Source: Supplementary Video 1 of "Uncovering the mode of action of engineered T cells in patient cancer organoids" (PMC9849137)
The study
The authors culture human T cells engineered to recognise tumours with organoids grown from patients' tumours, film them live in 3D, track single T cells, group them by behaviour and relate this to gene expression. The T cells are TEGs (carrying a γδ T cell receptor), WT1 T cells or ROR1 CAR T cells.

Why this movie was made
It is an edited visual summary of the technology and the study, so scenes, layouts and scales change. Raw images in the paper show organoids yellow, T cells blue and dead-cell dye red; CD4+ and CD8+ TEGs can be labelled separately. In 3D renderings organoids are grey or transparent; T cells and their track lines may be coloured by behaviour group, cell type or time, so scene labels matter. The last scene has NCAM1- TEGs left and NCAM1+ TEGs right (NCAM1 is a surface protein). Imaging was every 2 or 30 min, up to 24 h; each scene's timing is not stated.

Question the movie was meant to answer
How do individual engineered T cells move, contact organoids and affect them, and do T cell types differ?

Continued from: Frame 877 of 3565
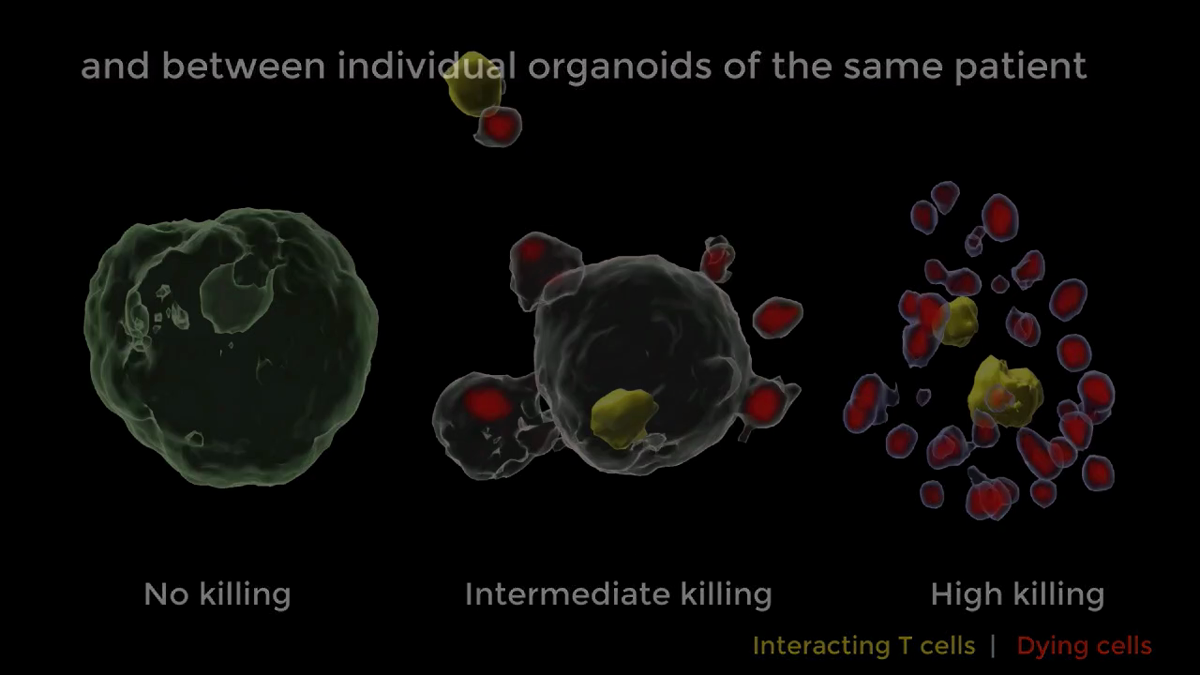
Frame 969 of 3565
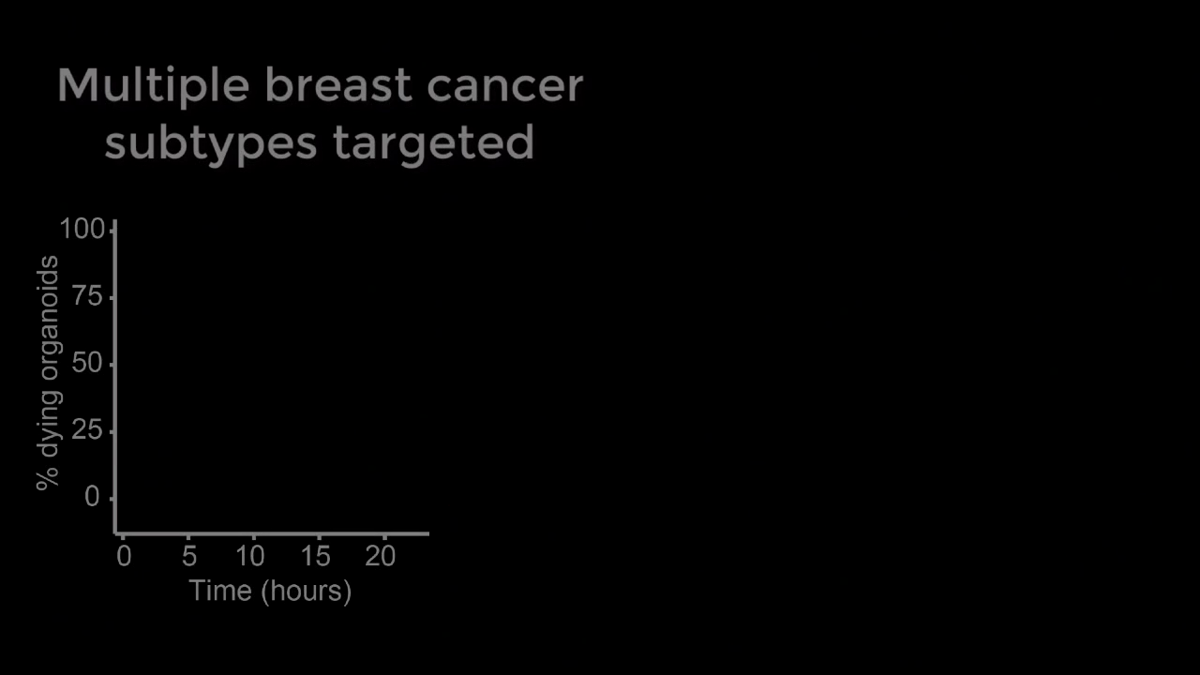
No organoid dies or takes up dye in this interval; the movie moves from three siblings to a large population. The organoids carry many codes, probably one per individual, and keep their shapes as the view pulls back, so their shrinking is not tumour loss. They range from smooth, rounded bodies to knobbly or deeply lobed clusters. This probably reflects differences in tumour cell adhesion and growth, as between M1837 and 13T, though no patient is named and some lobing could be damage.

Numbers matter because one organoid's fate may depend on chance T cell visits, whereas many reveal a tumour's intrinsic sensitivity. The still-empty graph will give the percentage of dying organoids over about 20 h across breast cancer subtypes. In such a curve, a delay would fit search and the build-up of lethal hits, while a plateau would suggest resistant or unvisited organoids. It counts organoids rather than cells, so partial killing could be hidden, depending on the threshold.

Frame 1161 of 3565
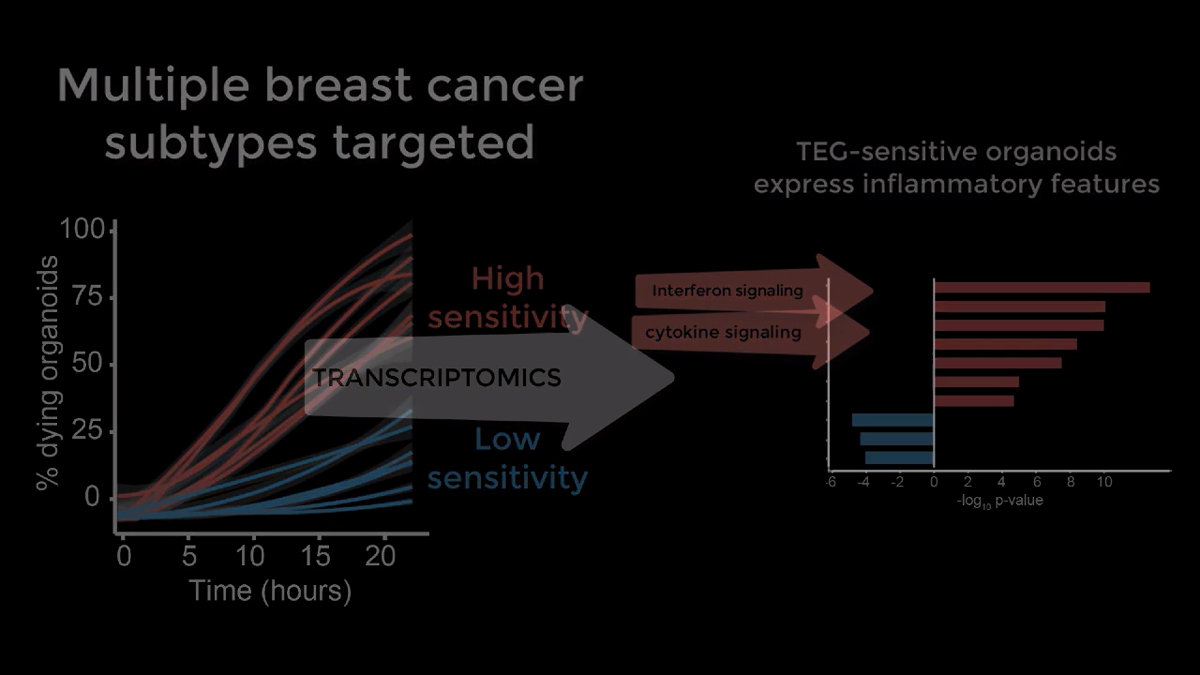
Tumour cultures lose organoids at very different rates under TEG attack. In the highly sensitive group, death is low for the first 2 h or so, then climbs steadily to about 60-100% of organoids by 22 h. The low-sensitivity group ends between nearly none and about a third. The delay fits search and accumulating hits. One sensitive culture levels off near 85%, perhaps leaving resistant or unvisited organoids, but several low-sensitivity curves are still rising, so some of that resistance may be slow killing rather than full protection.

Transcriptomics links sensitivity to interferon and cytokine signalling, named among seven gene sets enriched in sensitive organoids, against three unnamed ones in the others. From other work, interferon can raise adhesion molecules and butyrophilins on tumour cells, so this state probably improves T cell attachment and γδ receptor triggering. If RNA was sampled after T cell contact, however, interferon-γ released by TEGs could have produced the signature, and the scene does not say when it was sampled.

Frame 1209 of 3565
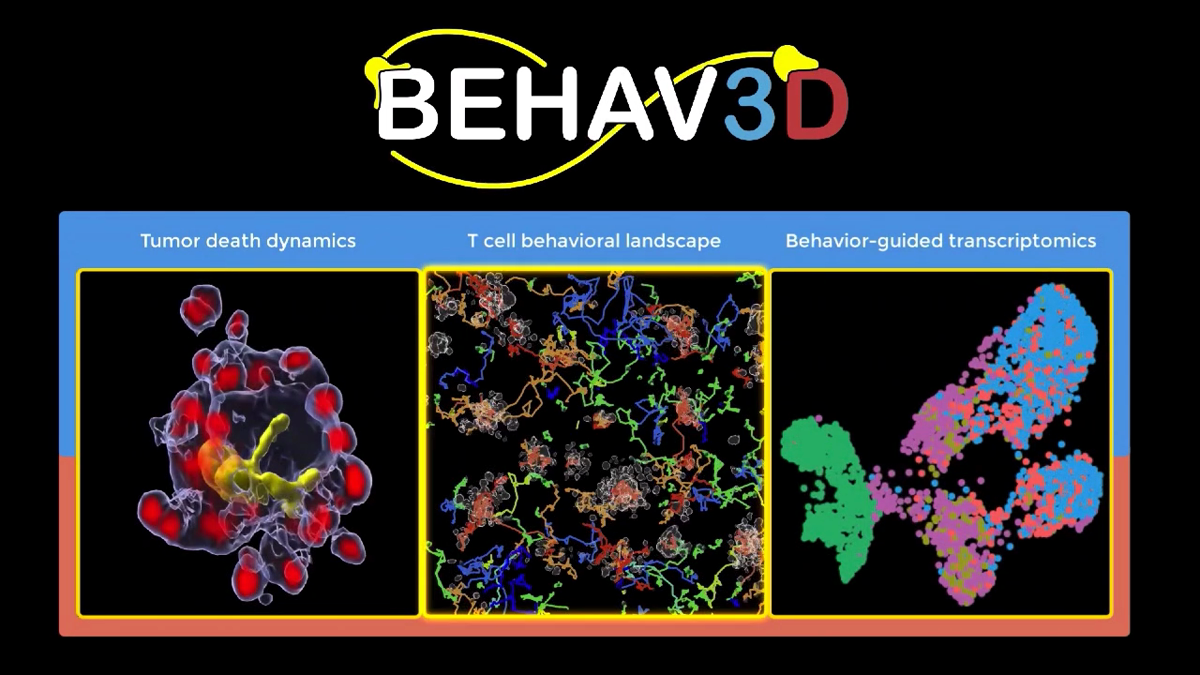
TEGs, or another engineered T cell product, since the scene names none, spread through one shared culture by distinct modes of movement. Their tracks begin as short stubs around the organoids and lengthen quickly until they fill most of the gaps. Cells with some codes make long, winding runs between organoids, which fits active search. Others leave short or densely folded paths, many of them over organoids, as repeated scanning or receptor-held engagement would. Because these modes coexist in one well, tumour sensitivity alone cannot explain them; CD4/CD8 identity, activation state or chance encounters probably contribute. The "T cell behavioral landscape" label supports reading the codes as behaviour groups. Accumulated tracks show where cells have been, not how many are in contact at once.

Several organoids end as looser sets of small rounded pieces, possibly from tumour breakup, but no dye is identified here to confirm death.

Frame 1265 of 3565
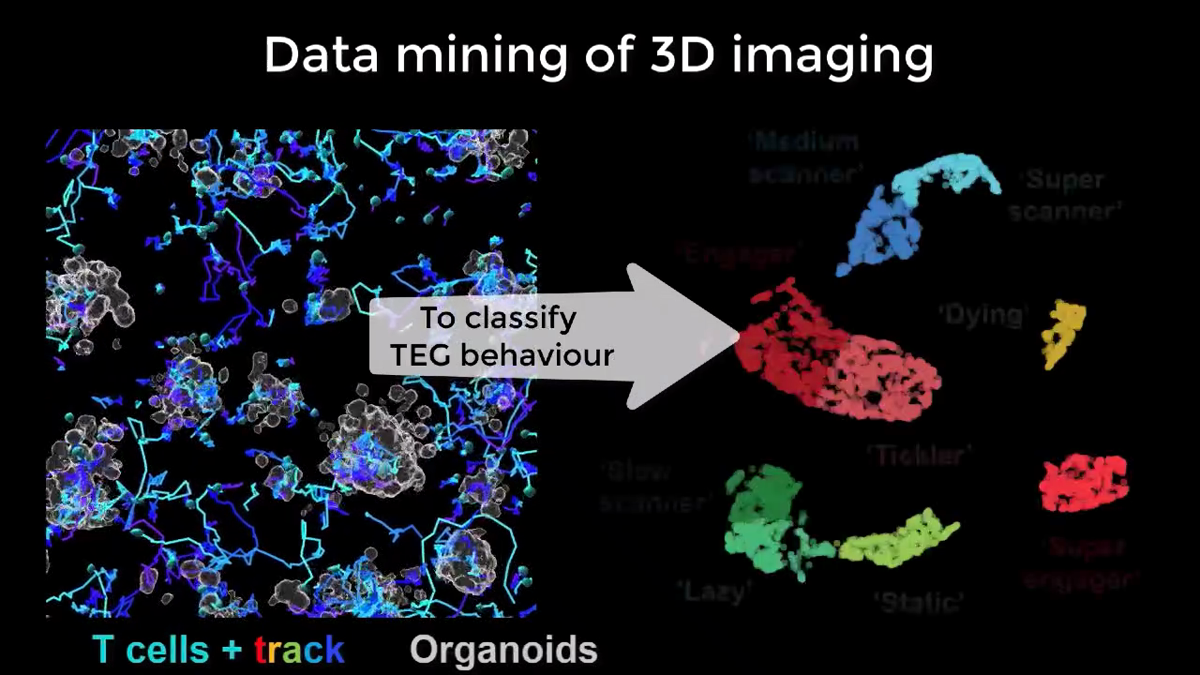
TEGs in one culture fall into nine behaviours, arising from how each cell balances movement against holding on to tumour. Tracks start short, then some cells make long runs through the gaps, including many late ones, while others keep folding over the same organoids. New segments share a code across cells, so here it probably marks time, unlike the earlier map.

The classes appearing separate "scanners" of increasing vigour, "lazy" and "static" cells, "ticklers", "engagers", "super engagers" and "dying" cells. "Ticklers" and "engagers" adjoin, as brief and longer contacts would if they form a continuum; "super engagers" stand apart, perhaps because strong receptor signalling stabilises the synapse. "Slow scanners" likewise grade into "lazy" and "static" cells. The "dying" class shows that TEG death is also tracked, as I suspected from the pale cells in 13T.

The largest organoid loosens at its edge, possibly from killing, but no dye is shown.

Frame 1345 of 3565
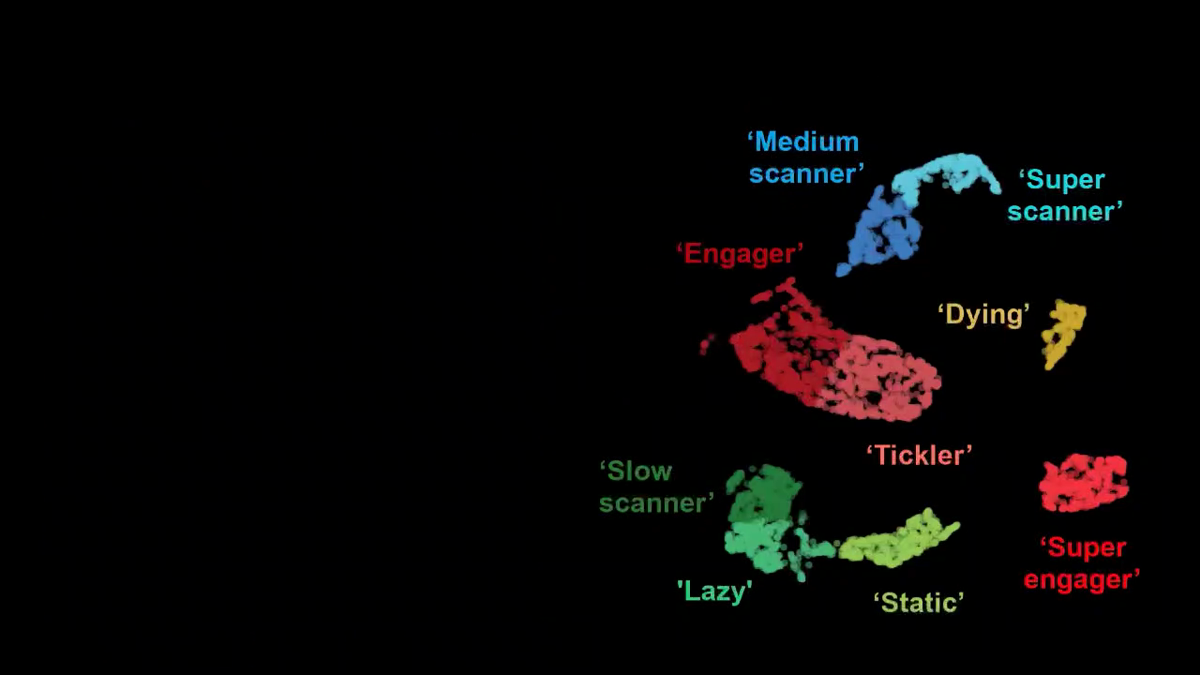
TEGs keep searching until the recording fades, so hours beside tumour have not stopped the population as a whole. New track segments change code together across the culture, confirming that it marks time. The latest segments include long runs through gaps that few cells had crossed before, as well as tight knots over organoids. Some cells are therefore still roaming while others stay on, or return to, tumour. Sustained crawling needs continued actin turnover, whereas receptor signalling probably holds the knotted cells in place.

The largest organoid meanwhile changes from a broad, lobed mass to a looser scatter of finer pieces. This strengthens the case for tumour breakup under TEG attack, though the tracks increasingly cover it and no dye confirms death.

The nine classes do not change once the culture is gone. A sparse bridge joins "lazy" to "static" cells, so loss of motility is probably graded. My reading of the isolated "super engagers" was too strong, because gaps in such a map do not reliably measure biological difference.

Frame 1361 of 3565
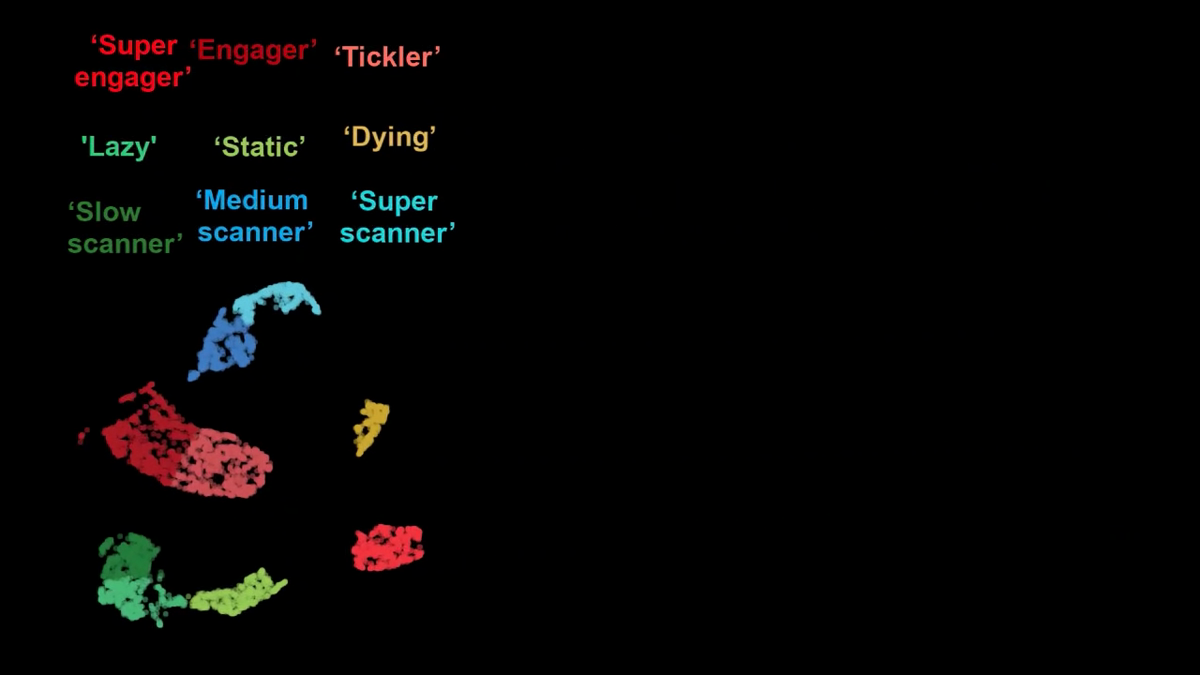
No T cell changes behaviour here, because the map of nine classes is only moved and reduced while its names are regrouped into a key; every cluster keeps its shape and neighbours.

The new grouping does suggest how the authors see the TEG population: cells that hold on to tumour ("super engager", "engager", "tickler"), cells with little or failing activity ("lazy", "static", "dying"), and cells that search (the three scanners). These probably correspond to receptor-driven arrest, loss of motility or viability, and continued actin-driven crawling. The groups are not sealed compartments, though: "slow scanners" are listed with the searchers yet lie against "lazy" cells in the map, as expected if crawling declines gradually. "Engagers" and "ticklers" likewise meet along a shared border, so that split may divide a continuum of contact. Whether one TEG passes between classes over time cannot be read from this map.

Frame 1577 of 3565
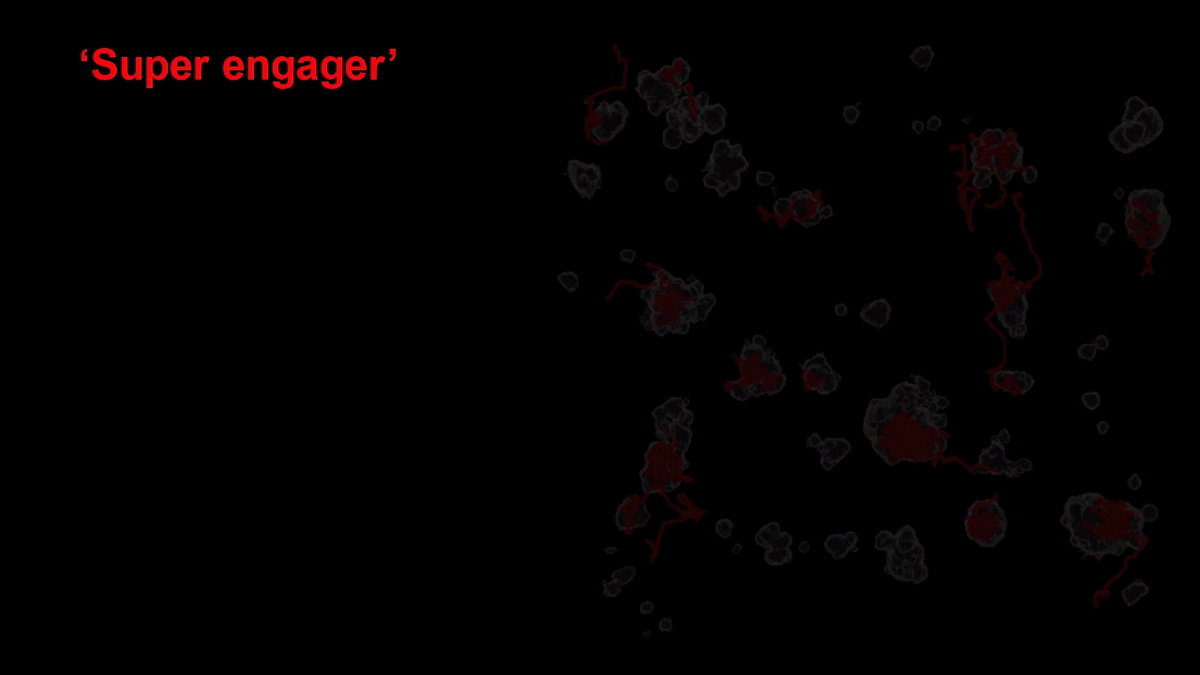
Tumour organoids break up over about 8 h while TEGs of all nine classes move among them, and the "super engager" class spends most of its time on tumour. With the classes projected back onto the culture, organoids start compact and become ragged cores inside haloes of small loose pieces by about 7:57 on the clock, probably hours. Tracks knot over many of those cores and no dye is shown, so lost adhesion and killing are likely rather than proven.

When only "super engagers" are kept, the organoids are drawn compact again, so their early shapes lie under tracks accumulated over the whole recording. These tracks form dense knots, as expected if receptor signalling keeps bringing the cells back to, or holding them on, the tumour surface. Thin tails run into the gaps, and a few join neighbouring organoids, so some cells probably arrive by crawling or move between targets, though accumulated paths do not show direction.

Engagement is uneven: several larger organoids are heavily covered, while many small ones and some medium ones have no such tracks. Surface area, ligand display or chance could explain this. Contact probably helps define the class, so its location on organoids is not independent proof of killing.

The stated analysis of over 150,000 TEGs and "tumor-specific signatures" corrects my earlier claim that the nine classes came from one culture; they were probably pooled across tumours.

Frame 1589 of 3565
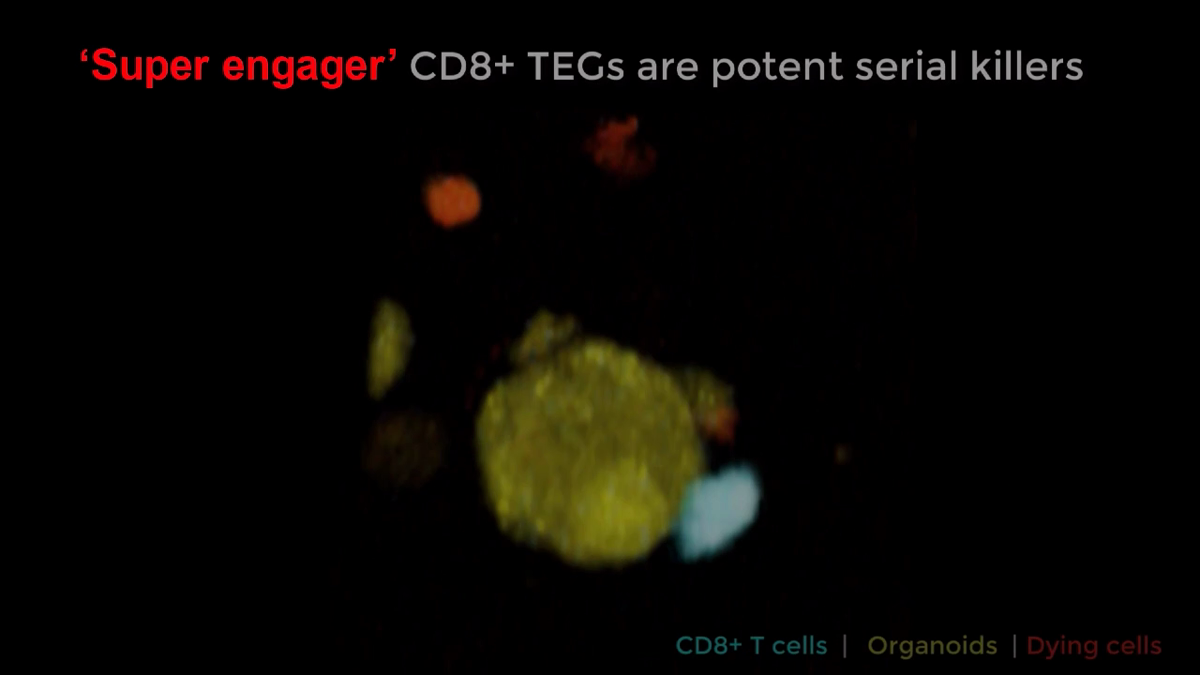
A CD8+ TEG has just made contact with a tumour organoid, the step that "super engager" tracks could not show directly. A lone T cell first lies in open space well away from the organoid, then a T cell, probably the same one, sits against its lower flank, compact and slightly elongated. It has probably arrived by actin-driven crawling and is now testing the surface with its γδ receptor; whether a synapse has formed is not yet visible.

The organoid is still a smooth, rounded, largely unstained mass. A stained cell on its rim and two separate stained bodies were already present before this contact, so they cannot be credited to it; earlier T cell visits or spontaneous death could explain them. The scene is fading in, so stronger dye does not mean more death.

The title calls these CD8+ cells "serial killers". Showing that requires one T cell to be followed through several new deaths, and none has yet occurred.

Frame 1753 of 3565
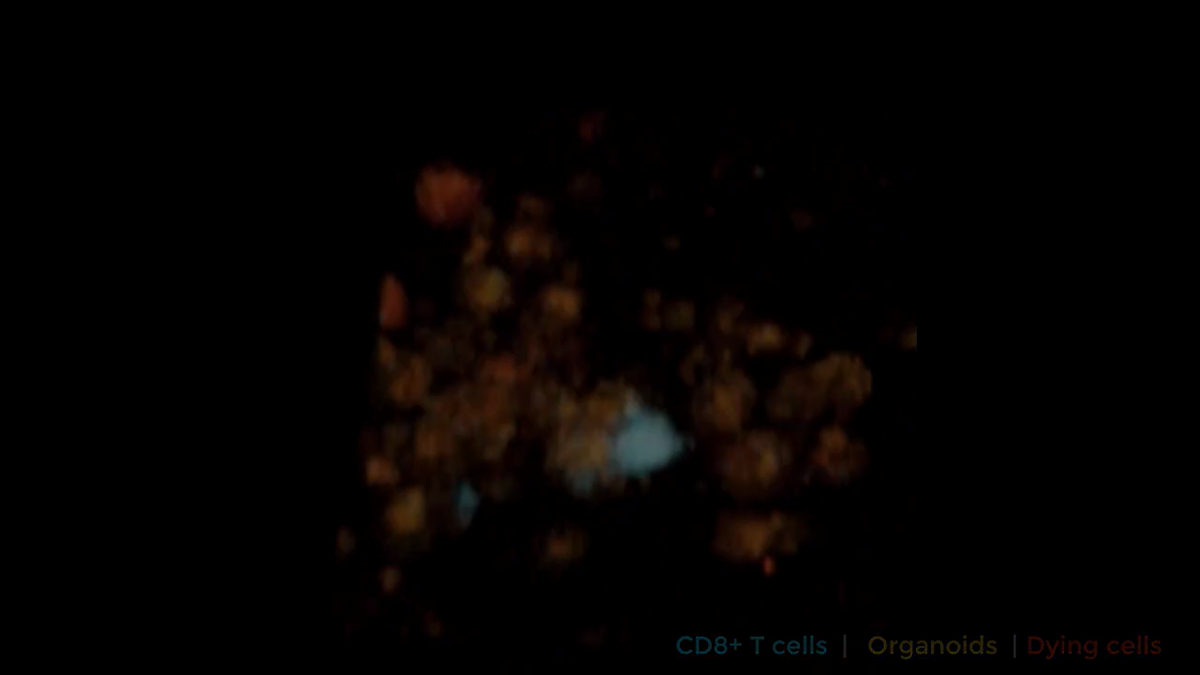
A CD8+ TEG appears to dismantle most of this organoid while staying on it, good evidence for the serial killing that was still unproven. After contact it flattens around the lower rim, with a bulky body and a thin, knob-ended arm, then crawls over the surface and later cups the shrinking core. Such reshaping needs rapid actin remodelling and probably lets the receptor engage several tumour cells in turn.

Tumour cells come off the surface as rounded pieces that increasingly take up dye, while the core stays largely unstained. This outside-in loss fits repeated perforin and granzyme hits plus failing adhesion. Loss starts slowly and then accelerates; the last compact core breaks up late, leaving a compact T cell against stained remnants, a change beyond the fade.

A small T cell-labelled body nearby may be a second T cell or a fragment, and undrawn CD4+ cells could contribute, so not every death can be credited to one killer.

